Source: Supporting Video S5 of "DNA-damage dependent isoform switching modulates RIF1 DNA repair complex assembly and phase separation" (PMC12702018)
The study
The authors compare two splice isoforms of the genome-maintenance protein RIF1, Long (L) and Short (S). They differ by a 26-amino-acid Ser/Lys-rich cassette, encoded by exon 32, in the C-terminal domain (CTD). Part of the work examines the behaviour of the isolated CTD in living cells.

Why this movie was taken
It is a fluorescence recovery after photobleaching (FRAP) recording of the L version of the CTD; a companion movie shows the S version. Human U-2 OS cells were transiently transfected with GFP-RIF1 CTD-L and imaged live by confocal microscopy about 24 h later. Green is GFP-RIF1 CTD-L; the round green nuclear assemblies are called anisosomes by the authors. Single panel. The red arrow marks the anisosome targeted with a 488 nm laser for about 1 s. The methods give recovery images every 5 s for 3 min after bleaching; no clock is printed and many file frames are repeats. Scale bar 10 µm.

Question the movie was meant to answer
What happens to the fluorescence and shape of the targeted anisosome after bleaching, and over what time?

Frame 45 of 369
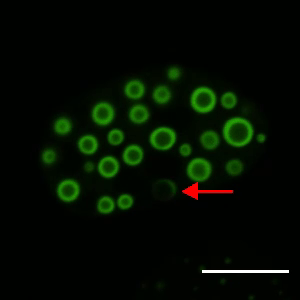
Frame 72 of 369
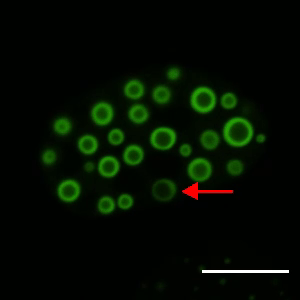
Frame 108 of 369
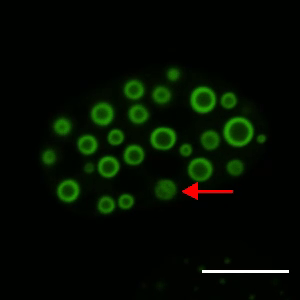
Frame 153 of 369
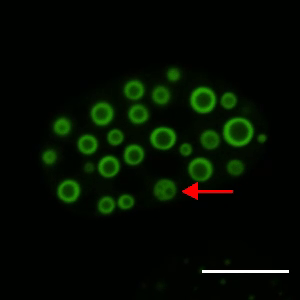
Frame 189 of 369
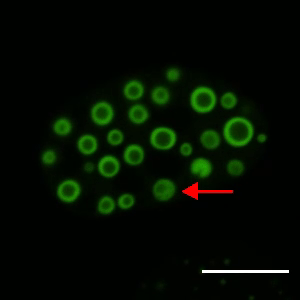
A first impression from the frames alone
Collapses cluster in space and time around the bleached body, as if disturbance spreads to neighbours. Seen: the target collapses first (about frame 106). The three unbleached collapses follow within about 25 s of each other, roughly 80-100 s after bleaching. All three lie among the five bodies nearest the target (roughly 5-6 µm), while nearly twenty more distant bodies keep their state. This complicates my note that rupture is spontaneous: direct bleaching is not needed, but a local effect of the bleach remains plausible. Candidate causes (inference): light-generated oxidants or the out-of-focus laser cone, or a cascade in which core material released by one collapse enters nearby cores and swells them until they burst. Against a simple distance rule, two bodies closer than the oval one stayed intact and the order does not follow distance. The pattern was noticed after the fact, in one nucleus.

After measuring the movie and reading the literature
Nuclear shells collapse near the bleached one
After one hollow protein shell in a nucleus was bleached, three of 22 untouched shells, all fairly near it, also collapsed and began to hollow out again, but a companion movie shows 10 of 14 untouched shells doing this all over the nucleus, so spread from the bleach is not established.

What is seen. In the RIF1 CTD-L movie the targeted shell keeps a dim ring for about 30 s after bleaching, then opens at one side and fills. Three of 22 unbleached shells do the same at 80, 95 and 100 s. They lie 4.6-6.0 µm away and rank 1, 2 and 5 by distance. Each event is abrupt; the two larger bodies shrink about 10% in diameter while keeping their green, which I read as a cavity bursting and losing fluid. Small vacuoles then appear and merge back towards a ring. The target collapses again near 140 s. The observation stands, though the permutation p of 0.002 describes a pattern noticed after the fact.

Does it spread from the bleach? The necessary controls (mock bleach, other wavelengths, scavengers, unbleached time-lapse) do not exist here, so cause is untested. The cleanest repeat is negative: in S4, 10 of 14 unbleached bodies collapse across the nucleus with no relation to distance (p=0.6), two of them twice, and one body was already solid before the bleach. The nested-shell movie S3 has early bursts beside the bleached body, but its p of 0.007 rises to 0.10 or 0.43 under stricter scoring, because fusions complicate it. Without the discovery movie the pooled test gives p=0.15.

What keeps a local effect possible: 7 of 8 bodies under 5 µm collapse in the three movies, and in S4 and S5 neighbours lose green gradually, graded with distance. This fits exchange of bleached protein (inference). Yet the size of the loss does not predict which body bursts, and a rupture-to-rupture cascade finds no support in S4 (p=0.32).

Relation to print. The source paper already states that these bodies undergo spontaneous cycles of closure and reopening, and repeated vacuole bursting is known in DNA droplets. Collapse without direct bleaching is therefore ordinary for this system. Not in the passages and figures I read: collapses of unbleached bodies in the FRAP movies, or their distance from the bleach. The paper's montage shows the target solid again at 95 s (S) and 145 s (L), unmarked. Since 3 of 22 unbleached bodies in S5 and 10 of 14 in S4 pass through the same stages, its solid ball and donut scores would benefit from an unbleached baseline (inference from two nuclei, one per isoform; no isoform comparison intended).

What would decide it: rupture time against distance in many nuclei, with and without a bleach.

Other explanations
1. Chance clustering of spontaneous ruptures: about 50%. For: post hoc, 3 events, S4 negative. Against: S5 p=0.002; all three movies p=0.016-0.018, but that includes the discovery movie and falls to 0.12 in the strictest S3 variant.
2. Regional state of the nucleus (shell age, protein level, chromatin): about 20%. One bleach per nucleus cannot separate region from bleach.
3. Photodamaged protein or light-made oxidants reaching neighbours: about 15%. For: distance-graded green loss. Against: dose mismatch, 80-100 s delay. Untested.
4. Stray laser light on neighbours: about 7%. In the first post-bleach image S5 neighbours within 7 µm are still 0.975-1.008 and S4's nearest 0.93-0.97; most loss comes later.
5. Cascade, one rupture triggering the next: about 5%. For: three events in 20 s (p about 0.03). Against: order not by distance; S4 space-time pairs 3 against 2.0 expected, p=0.32.
6. Focus drift or file artefact: under 3%; single bodies fill and shrink while adjacent ones do not change.
Whole-field imaging light could drive ruptures in any of these; no dark control.

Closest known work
PMC12702018 (source, passages opened): nearest. Same bodies; already reports spontaneous closure and reopening, and disintegration of bleached bodies. No neighbour or distance analysis.
PMC10275875 (passages opened): nearest outside paper. DNA droplets cut by enzymes show repeated vacuole growth and bursting, swelling then deflation. Same kind of cycle; in vitro, enzyme-driven, tens of minutes.
PMC11465050 (abstract only): poly-PR hollow nuclear condensates resembling TDP-43 anisosomes.
PMC12688062 (abstract only): TDP-43 multiphase bodies with Hsp70 core.
PMC9269098 (abstract only): FLIP; neighbour green loss is an ordinary effect of this type.
Left as new: the time and distance map of unbleached collapses relative to the bleach, which does not establish spread, and that unbleached bodies pass through the same stages the paper scores as FRAP recovery.

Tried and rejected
First distance map used a wrong target coordinate and merged bodies (and the S5 distances); redone in a check. A check gave no output; split into checks. Pre-rupture swelling as predictor: S5 diameters change at most about 2%, not convincing. Cascade in S4: negative.
S3 counts were hand-scored from traces and viewing, and three tracked bodies (target, 4.9 and 17.0 µm) were left out of a check. Rechecked: the 17.0 µm body visibly merges with a giant (frame 12), and the late jump at 23.0 µm coincides with a small body merging into a giant (frame 54), so neither is a collapse. Sensitivity: S3 p=0.007 as scored, 0.10 if those jumps are counted, 0.43 if the two fusion-linked or nested collapses (3.8, 9.5 µm) are dropped and the 23.0 µm jump counted.
S1/S2 as no-bleach controls: cores mostly unresolved.

